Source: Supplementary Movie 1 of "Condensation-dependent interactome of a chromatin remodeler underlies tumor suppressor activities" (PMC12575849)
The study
The authors examine the human chromatin remodeler CHD1, which is mutated in some cancers, using purified protein, cultured cells and tumour models. They compare wild-type CHD1 with versions lacking parts of the protein.

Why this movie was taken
To look directly at the shape of single protein molecules, as a check on a sequence-based prediction of which parts are folded and which are disordered. No cells are filmed. Recombinant full-length wild-type human CHD1, made in insect cells and purified, was diluted to about 2 nM, deposited on freshly cleaved mica, washed and imaged in liquid by high-speed atomic force microscopy. There is no fluorescent marker: the black-orange-white scale is taken to be height by the usual AFM convention, brighter being taller. Single panel, with no parts of the molecule labelled. The printed clock runs from 0.00 to 15.90 s over 107 frames, about 0.15 s per frame. Scale bar 10 nm.

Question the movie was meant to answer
What is the shape of a single CHD1 molecule on the surface, and how do its different parts behave over time?

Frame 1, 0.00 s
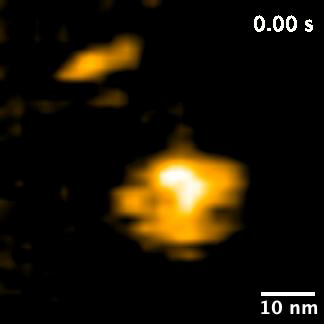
CHD1 is an ATP-driven remodeler of about 1,700 residues that slides and spaces nucleosomes. Other work shows that its paired chromodomains read H3K4 methylation and gate the two-lobed ATPase motor, while a SANT-SLIDE domain grips linker DNA. Long stretches outside these folded modules, especially toward the two ends, are predicted to be disordered. Here the protein has no nucleosome, and no ATP is mentioned, so the movie probes the molecule's own thermal motion on mica: folded domains should persist as tall bodies, whereas disordered segments should lie low and change shape from frame to frame.

At the start, the protein has a main body about 25 nm across, with a bent, taller ridge surrounded by lower material. The ridge probably marks packed folded domains, perhaps including the motor, though height alone cannot identify them. The body is wider than a compact protein of about 200 kDa should be, which suggests spread or moving parts, although tip broadening adds width. Its ragged margin and low spur may be flexible segments shifting during the scan. A smaller, lower patch about 16 nm long lies apart, beyond the spur. It could be another CHD1 domain on an unresolved disordered tether, or a separate molecule or fragment; whether the two stay together will help decide.

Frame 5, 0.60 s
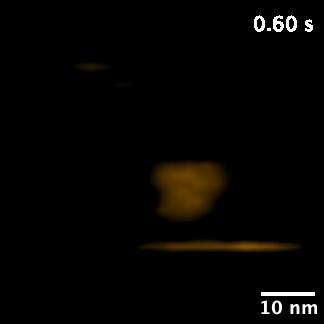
CHD1 keeps a compact core while its periphery rearranges faster than the scan can follow. Over the first 0.45 s the tall ridge bends and changes its peaks but stays in place, as expected of folded domains jostling against one another while adsorbed to mica. On the side away from the spur, a small lobe becomes distinct and lies roughly 10-15 nm from the ridge, joined by low, ragged material that changes in every frame. It is probably a mobile segment or small domain on a flexible linker.

The distant patch makes a brief excursion: at 0.15 s its main part lies about 12 nm from where it began and only some 21 nm from the core, with a second small spot farther out, and by 0.30 s it is back. A move away and straight back fits a tether, but a weakly adsorbed fragment would do the same.

At 0.60 s the whole image darkens and a scan-line streak appears, pointing to a height-offset or tip disturbance rather than collapse of CHD1. Only a roughly 13-nm-wide core still stands out clearly, so the loss of the lower parts here says nothing about unfolding or detachment.

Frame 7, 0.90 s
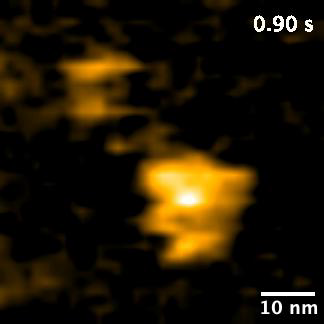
CHD1's core comes through the disturbance intact: by 0.75 s the tall body is back in the same place, with two peaks about 5 nm apart, the second lying toward the arm's side. This supports the reading that the dark frame was a measurement fault, and it fits folded domains that stay packed together.

The lobe on the side away from the spur is much less constant. It cannot be told apart from the body at 0.75 s, then at 0.90 s it stands about 9 nm from the highest peak, across a lower saddle. It probably swings on a flexible linker, sometimes resting against the core, though it may also have moved too fast to be caught.

The distant patch is compact at 0.75 s and shows two parts about 8 nm apart at 0.90 s. Their straight, scan-aligned edges suggest it moved while being traced, so this need not be a real division. Low material now reaches from the core toward it, as a disordered tether would, but the mica background is equally mottled, so the link remains unproven.

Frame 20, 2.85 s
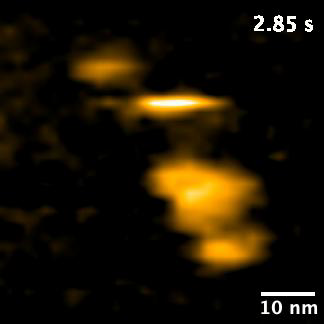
CHD1 now behaves like a stable core carrying an arm that crosses from flank to flank within a scan or two. The small lobe is on one flank of the core at 1.80 s and on the other, some 14 nm away, by 2.10 s. It stretches into a thin, low extension by 2.25 s, is back toward the first flank by 2.40 s and lies against the core at 2.55 s. Between 2.70 and 2.85 s it crosses again, moving about 13 nm and ending about 11 nm from the core's peak. That last swing covers roughly 60° about the core in a single 0.15 s frame, probably by thermal motion on a disordered linker interrupted by brief sticking to mica or core. Its identity remains unknown.

The core keeps its place and its bent ridge is recognisable through 2.55 s. It is already dim at 2.70 s, before the bright streak of 2.85 s, so a frame-to-frame height offset is likelier than flattening.

The distant patch keeps its head some 25-30 nm from the core, while low strands repeatedly appear between them, nearly bridging the gap at 1.35, 1.65 and 2.55 s. This strengthens the tether reading without proving it. The tall streak at 2.85 s could be a tether segment catching the tip, a passing molecule or a feedback spike.

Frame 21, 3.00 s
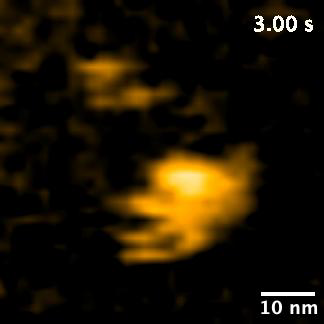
CHD1's mobile arm moves again within a single frame, this time too fast to be drawn as one body. The compact lobe is gone from its place below the core. In its stead, three low, scan-aligned fingers reach about 10 nm sideways from the core and a curved strand, on the flank where no material stood at 2.85 s. Probably one flexible segment, perhaps with the small domain attached, was caught at several positions as successive lines were traced; three separate strands are less likely but possible. The arm has thus crossed over and back in two successive frames, so its swings take no longer than a scan, and slower stretches reflect pauses on mica or core.

The core stays put, and its peak, about 5 nm wide, stands out more clearly again, as expected if the dimmer frames at 2.70 and 2.85 s were height offsets and not flattening. The tall streak has vanished, so it was transient. The distant patch keeps its place but breaks into low strips, without a continuous bridge to the core, so its tether remains unproven.

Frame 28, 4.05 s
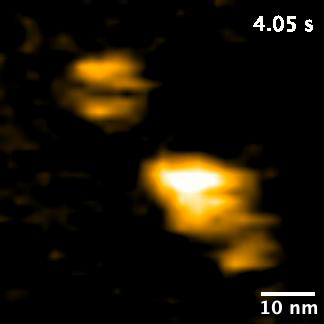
CHD1's mobile arm seems to end in a small folded domain: after the smear at 3.00 s, a compact lobe reappears at 3.15 s. It first lingers about 8-12 nm from the core's peak, then at 3.45 s only a low sideways tongue remains, in a frame where the whole image dims, probably by an offset. At 3.60 s the compact lobe sits about 15 nm out to the flank with a second, lower nub nearby, and at 3.75 s a low strand joins it to the core, as a flexible linker would. Between 3.90 and 4.05 s it jumps about 13 nm to the opposite flank, ending some 17 nm from the peak. This pause-and-jump pattern fits thermal motion interrupted by brief sticking to mica. The small CHCT domain, known from other work in CHD1's C-terminal region, is one candidate; SANT-SLIDE is another, and so are the chromodomains, although in nucleosome-bound yeast Chd1 these contact the motor (PMC6118821).

The core stays put while its peaks flicker. Low material almost closes the gap to the distant patch at 3.75 s, across fairly dark mica, and is gone by 3.90 s, so a tether is likely but unproven. From 3.45 s the patch shows a second part about 5-8 nm from its head in every frame, which makes motion during tracing a less likely cause of the split.

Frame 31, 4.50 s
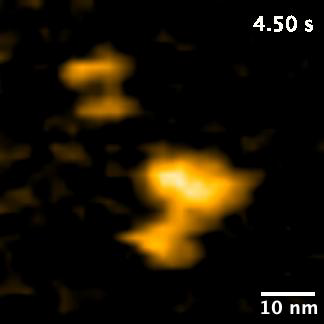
CHD1's mobile arm crosses back beneath the core, and its attachment now shows clearly. At 4.20 s the small lobe is still out on the flank, about 20 nm from the core's peak; by 4.35 s material is drawn in to within 8-10 nm, with smeared fingers to both sides, and at 4.50 s a lobe stands on the opposite flank, roughly 15 nm from where it was. A neck of protein now joins lobe to core, strengthening the case that it belongs to CHD1 and pivots on a flexible linker. The core stays put while its peaks rearrange.

Faint material appears between core and distant patch at 4.20 s, but the mica is equally mottled in that frame. At 4.35 s patchy material extends from the core and stops some 8 nm short of the patch, and at 4.50 s nothing shows. These frames are compatible with a disordered tether that moves too fast to trace, but add little evidence for one. The patch's second part recurs about 7-9 nm from its head, now linked at one side, so the split may be real structure.

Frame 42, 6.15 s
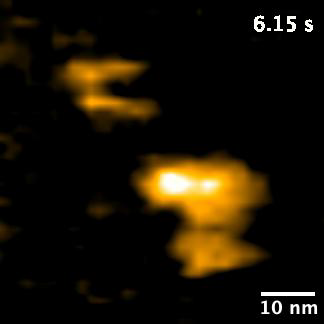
CHD1's mobile arm folds against its core and then swings out again, as a small domain on a flexible linker would. At 4.80 s the arm is a drawn-out hook running from the core. By 5.10 s it curls back, enclosing a low gap a few nanometres wide, which is filled at 5.25 s and partly open at 5.40 s. A small lobe then rests about 9-10 nm from the core's highest peak from 5.55 to 5.85 s, probably held by brief contacts with core or mica. By 6.15 s it stands about 15 nm out, beyond a shallow groove. Nothing shows that the folding is regulated; thermal motion suffices.

The core stays in place and shows two peaks about 6-7 nm apart by 6.15 s. They lie side by side across the arm's direction, whereas at 0.75 s the pair ran along it, so the same two domains cannot be assumed; small shifts of folded domains or uneven tracing could both rearrange the peaks.

The distant patch fragments, merges and forks again, with its link now on the other side, so its two parts are not a fixed structure. At 5.10 s a tall, scan-aligned streak appears between patch and core, like that at 2.85 s, and is gone one frame later: a raised tether segment or a tip catch. A low strand reaches toward the core at 5.85 s, consistent with a tether but still not proof.

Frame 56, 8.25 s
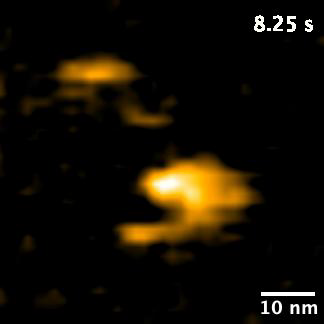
CHD1's mobile domain again reaches out to its limit, then springs from flank to flank while staying attached. The lobe moves from about 15 nm off the core's peak to about 20 nm at 6.90 s, with a low nub between them. That matches its reach at 4.20 s, so the linker probably sets the range. By 7.05 s, one frame later, it stands some 14 nm away on the opposite flank; at 7.20 s it is fainter and apparently cut off from the core, and at 7.35 s it is folded in against it. It swings back out by 7.50 s and has a continuous neck at 7.95 s, then crosses again by 8.25 s on a low strand. The linker can therefore go unseen in a connected molecule, so gaps before the distant patch do not argue against a tether.

At 7.35 s a low strand runs from the patch to within about 2 nm of the core, across dark mica, which favours a tether. The patch's low extension at 7.95-8.25 s fits one too, but stops well short.

The core stays put, but from 7.50 s its second peak sits about 2 nm nearer the arm's base than at 6.15 s, bending the ridge. Its folded domains probably shift slightly against each other without unpacking.

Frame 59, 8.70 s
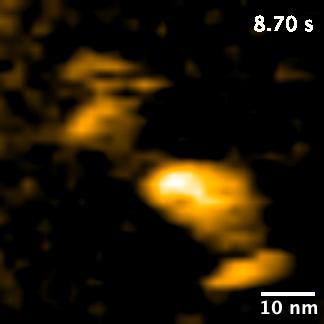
CHD1's mobile domain springs back across the core's underside and then stays extended, so it alternates between one very fast jump and slower drifting. Between 8.25 and 8.40 s it moves about 23 nm, from one flank to the other, stopping some 20 nm from the core's peak. It then shifts about 9 nm inward beneath the core, on a short neck at 8.55 s, and by 8.70 s lies about 21 nm out as an elongated body beyond a narrow groove. This again matches the roughly 20-nm reach, supporting a limit set by the linker. The elongation could be a domain with trailing linker, or motion during tracing.

The core keeps its place and regains its bent ridge after dimming at 8.55 s.

The distant patch's head is faint at 8.70 s, and a brighter part about 12 nm from it lies some 20 nm from the core's peak, about 5 nm closer than the head. Faint material connects it to the core, but the mica background is just as high, so this frame neither supports nor weakens a tether.

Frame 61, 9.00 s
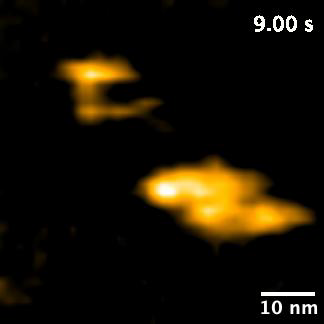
CHD1 draws its mobile domain back toward the core, again passing through a state too fast to trace. The elongated lobe is gone by 8.85 s, leaving only a thin, scan-aligned spike and low material beside the core. At 9.00 s a lobe stands about 11 nm from its place at 8.70 s and 19 nm from the core's highest peak, broadly joined to the core and still within the roughly 20-nm reach. A smaller peak beneath the ridge, about 9 nm from the highest peak at 9.00 s, may be a folded part of the arm's base or a core domain newly exposed. The bent ridge persists.

The distant patch now looks like a small folded domain with a flexible tail. Its head holds its place, while low material forms a nearly continuous bridge to the core at 8.85 s. By 9.00 s the material is a hooked strand ending about 10 nm short. The mica is darker now than at 8.70 s, so background mottling explains this less well. As with the strand at 7.35 s, this is good evidence for a disordered tether, though a neighbouring fragment remains possible.

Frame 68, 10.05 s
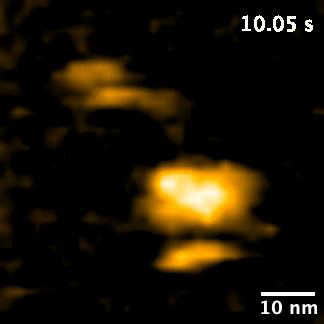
CHD1's mobile domain makes an unusually traceable sweep beneath the core, slowing as it goes, then lingers there. From 9.00 to 9.60 s the lobe crosses from one flank to the other in shrinking steps of roughly 12, 7, 4 and 2 nm, ending about 9 nm from the core's highest peak. At 9.30 s the arm is a hook curling back under the core, as if a flexible linker trails the domain. From 9.75 s the lobe drifts only a few nanometres, first on a broad neck, then beyond a narrow groove. Brief contacts with mica or core probably slow it; the groove need not mean detachment.

The core stays put. From 9.45 s it shows two peaks, roughly 5-10 nm apart from frame to frame, the second near the smaller peak of 9.00 s although the arm has moved. That favours a core domain over the arm's base for that peak.

The distant patch keeps its head while its tail re-forms repeatedly. At 10.05 s a low, curved strand extends toward the core across mostly dark mica without reaching it, again compatible with a disordered tether without proving it.

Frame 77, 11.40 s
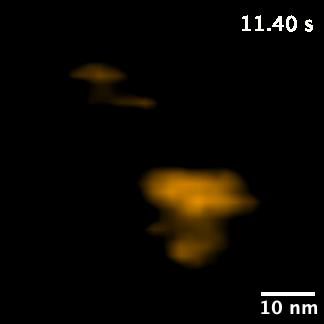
CHD1's mobile domain settles into its longest pause so far, staying under the same side of the core until 11.40 s, in contrast to its earlier flank-to-flank jumps. It remains roughly 10-14 nm from the core's peak and mostly shifts only about 2-4 nm per frame. It is not locked: at 10.35 s it smears into low strips, and at 10.65 s it draws out sideways as a hook, 6-7 nm from its neighbouring positions, before returning. Weak contacts with mica probably hold it while the linker keeps moving. The neck is continuous at 10.80 s, hidden by a groove at 10.95 s and visible again at 11.10 s, so such grooves do not mean detachment.

The core stays put. At 11.10 s its smaller peaks run down toward the neck, so the lower peak I favoured as a core domain could be the arm's base after all.

The distant patch's head stays in place while its tail reshapes; a bright spot at 10.50 s is transient, perhaps a raised segment or a tip catch. The overall dimming at 11.40 s resembles the earlier offsets, so the missing bridge there says little about a tether.

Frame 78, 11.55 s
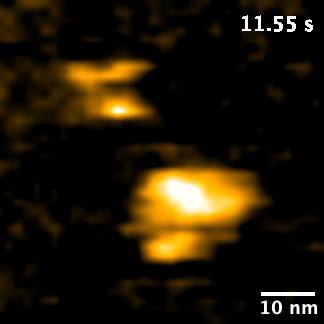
CHD1's core comes through a second dimming unchanged: its tall ridge, nearly 10 nm long, stands out again in the same place. As at 0.75 s, this points to a measurement offset rather than flattening, and fits folded domains that stay packed.

The mobile domain continues its long pause beneath the core. It shifts only about 4 nm and lies roughly 10 nm from the middle of the ridge, beyond a narrow groove. Thin, scan-aligned strips flank its base on both sides, probably the flexible linker or the domain's edge moving during tracing while the domain is held by brief contacts.

The distant patch keeps its head, but its low side strand is replaced by a bright spot about 8 nm from the head. A similar spot appeared at 10.50 s, so this may be a recurring bunched segment or small domain in the tail, though a tip catch remains possible. A faint arch beside the core stops short of the patch, and the mottled background is back, so the tether remains unproven.

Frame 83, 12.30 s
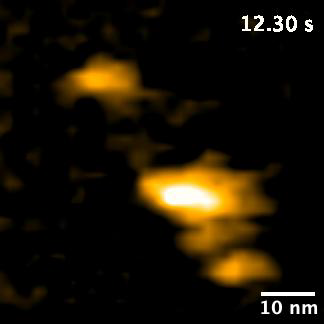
CHD1's mobile domain ends its roughly two-second pause and swings outward, drawing its linker out. Through 11.85 s the lobe stays 9-10 nm from the core's peak, on a broad neck at 11.70 s. By 12.00 s it is smeared and farther out, as if released from brief contacts while being traced. At 12.30 s it is compact again about 16 nm out, some 13 nm from its resting place and still within the roughly 20-nm reach. A lower nub now lies between lobe and core, probably bunched linker, though a second small domain is possible.

The core keeps its place, its ridge widening and then showing two peaks at 12.15 s, consistent with small domain shifts.

The distant patch's bright spot is gone by 11.70 s and returns weaker at 11.85 s, which favours a flexible tail segment over a stable domain. By 12.30 s low material joined to the core stops only about 5 nm short of the tail, across fairly dark mica, again favouring a tether without proving it.

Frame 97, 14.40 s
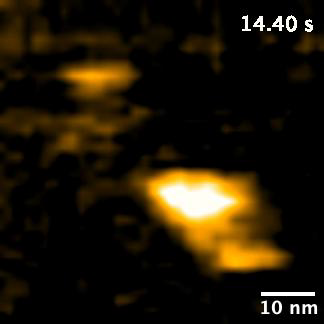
CHD1's mobile domain stays out on the flank until 12.90 s, then swings repeatedly between flank, underside and core. At 12.90 s it stands about 17 nm from the core's peak on a drawn-out neck. One frame later, at 13.05 s, it lies about 10 nm away beneath the core, by 13.20 s it is back near the flank, and by 13.35 s it lies only about 8 nm from the peak, with low material curling around to it from that flank, probably the linker, much as in the hook of 5.10 s. By 13.65 s it is drawn out again, about 17 nm from the peak, and at 13.95 s it is once more folded close beneath the core. From 14.10 s it stays on the flank, and by 14.40 s a broad neck joins it to the core. These reversals fit unregulated thermal motion.

The core stays in place; its dimming from 13.95 to 14.25 s, on a fully dark background, is probably an offset.

The distant patch shows a second part about 6-9 nm from its head in most frames from 12.45 to 14.25 s, though not at 12.90 s, before dispersing into low strips. This weakens my reading of a merely flexible tail: it may include a small domain or a compacted segment that pauses on mica. Faint material approaches the core at times, but no continuous bridge appears.

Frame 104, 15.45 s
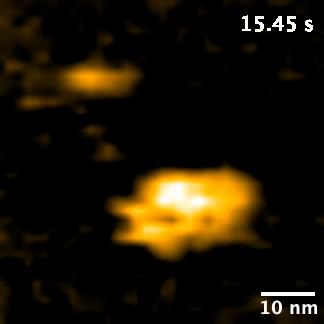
CHD1's mobile domain crosses the core's underside, wanders there and ends folded against its core, in a more compact shape than the drawn-out states before. At 14.55 s it is a small lobe about 17 nm from the core's peak, on a low neck. By 14.70 s it has shifted about 10 nm to beneath the core, and at 14.85 s it goes on to the opposite flank, about 14 nm out on a clear neck. By 15.00 s it is back beneath the core, then reaches out to about 14 nm at 15.15 s, with a nub midway that is probably bunched linker. By 15.45 s the material lies within 7-10 nm, enclosing two low pits and sending out two short spurs, as looping linker would.

The core stays put, though its tall area shrinks to two peaks about 4 nm apart as its flank broadens; slight domain shifts or a contrast change could explain this.

The distant patch has a second part about 9-11 nm from its head, on the side facing the core, at 14.70 s and from 15.00 to 15.30 s. At 14.85 s a faint, open ring of material lies between patch and core instead, and by 15.45 s the part is gone. This fits a compacted segment or small domain that pauses on mica and then comes loose. Faint material extends from the core at 14.55 and 14.85 s, but the mica is similarly mottled, so the tether remains likely but unproven.

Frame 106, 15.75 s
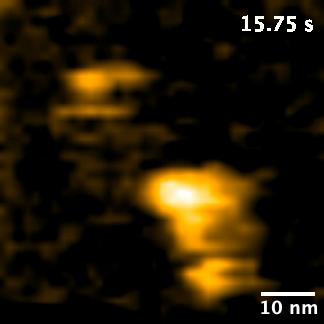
CHD1's mobile domain swings away from the core in two outward steps, so the compact shape at 15.45 s was brief and not a new resting state. By 15.60 s the lobe lies about 13 nm from the core's peak, beyond a gap, with a small nub partway along one side that is probably bunched linker. By 15.75 s it has moved another 6 nm or so and stands about 16-17 nm out, within its roughly 20-nm reach. A thick neck now runs most of the way, ending at a narrow groove, and scan-aligned fingers suggest the domain was still moving while traced. Thermal motion suffices.

The core stays put; its two peaks, about 5 nm apart at 15.60 s, merge into one ridge, a small domain shift at most.

The distant patch keeps its head, but its core-facing part is now a low strip about 6 nm away, more like a flexible segment than a stable small domain. No bridge shows at 15.60 s, and mottled background at 15.75 s hides any, so the tether remains unproven.

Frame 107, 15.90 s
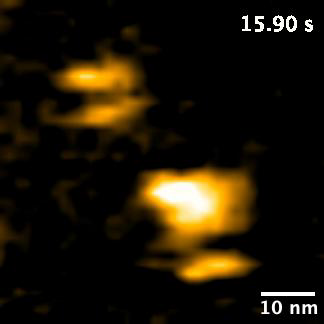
CHD1 ends the movie with its core intact and its mobile domain still extended, pausing after the outward steps. The lobe shifts only 3-4 nm and lies about 14-16 nm from the core's ridge. The thick neck of 15.75 s has shrunk to a low stub that stops at a narrow groove, so the linker has probably rearranged or moved too fast to trace. The lobe's scan-aligned, two-peaked outline suggests motion while held, though two small parts are possible.

The core again shows a bent ridge running toward the arm's base; its greater brightness is probably a frame-to-frame height offset.

The distant patch regains a thicker core-facing part about 8 nm from its head, which weakens my reading at 15.75 s of a merely flexible segment. Faint material stops short of the core, so the tether stays unproven. Still, apart from one excursion to about 21 nm at 0.15 s, the patch has kept its head about 25-30 nm away for 16 s, favouring two smaller regions flexibly linked to one stable folded core.

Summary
CHD1 is a nucleosome-sliding motor. With no nucleosome present and no ATP mentioned, the movie shows the protein's own thermal motion. A taller core, probably packed folded domains, keeps its place throughout; with the low material around it, it measures about 25 nm across at the start. Its tall ridge or paired peaks return after dimmings at 0.60, 3.45 and 11.40 s that are probably measurement offsets.

A small lobe, probably a folded domain on a flexible linker, roams one side of the core, on average about 13 nm from its centre and out to about 20 nm. It crosses from flank to flank within a single frame (2.70-2.85 s, 3.90-4.05 s, 6.90-7.05 s; about 23 nm at 8.25-8.40 s), smears when too fast to trace (3.00 s), lingers beneath the core (about 9.6-11.85 s), folds in (5.10, 7.35, 13.35, 15.45 s) and extends again by 15.75-15.90 s. A neck often joins it to the core.

A second, lower patch stays 25-30 nm away, except for one excursion to about 21 nm at 0.15 s. Thereafter its head holds its place while the rest re-forms, and faint strands intermittently reach toward the core. The clearest cross dark mica (3.75, 7.35, 8.85 s); others are no stronger than the mottled background.

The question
The movie answers it partly. On mica, CHD1 appears as one stable, tall core with at least one small domain flexibly attached, and probably a second region on a longer, mostly unseen tether. The core is recognisable at 0.00, 4.05, 8.70, 12.30 and 15.90 s. The arm's attachment shows best at 4.50, 7.95 and 14.40 s, and its speed at 2.70-3.00 and 8.25-8.40 s. This supports a protein combining folded and disordered parts. It also fits the authors' movie legend, which names three globular parts (chromodomains, ATPase motor and DNA-binding domain), with disorder at both ends and between motor and DNA-binding domain.

The movie by itself cannot say which domain is which, since nothing is labelled, nor prove that the distant patch belongs to CHD1. Mica contacts and the scanning tip may alter the motion, and one molecule cannot show what is typical.

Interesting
First, the lobe alternates jumps with slow spells of about two seconds, shifting typically 2 nm per frame in its long pause and nearly 6 nm otherwise, yet stays within roughly 20 nm. Its sideways position is largely forgotten after about 0.45 s. The linker may set the reach and brief sticking the pauses; disordered regions attach only weakly to mica in other work (PMC9776203). I am fairly confident of the pattern, less of its cause. Shortening the linker should shrink the reach, and changing salt or surface should alter the pauses.

Second, the two outlying parts behave differently: the lobe roams while the patch's head mostly stays put, with a second part about 5-12 nm away in roughly 80% of frames. They could be regions on opposite sides of the motor with different surface affinity. The patch could be the DNA-binding domain beyond the disordered linker, which in yeast Chd1 has about 82 residues missing from the structural model (PMC5391205), but this is a guess. Confidence is low to moderate. Tags on each end, or domain deletions, would show which part disappears.

Third, the core's peaks shift and change direction while it stays in place, and the lobe sometimes folds against it. Core domains may rock, and the lobe may dock transiently. Confidence is low, because tip and contrast effects could mimic this. ATP analogues, nucleosomes, crosslinking or single-molecule FRET could test it.

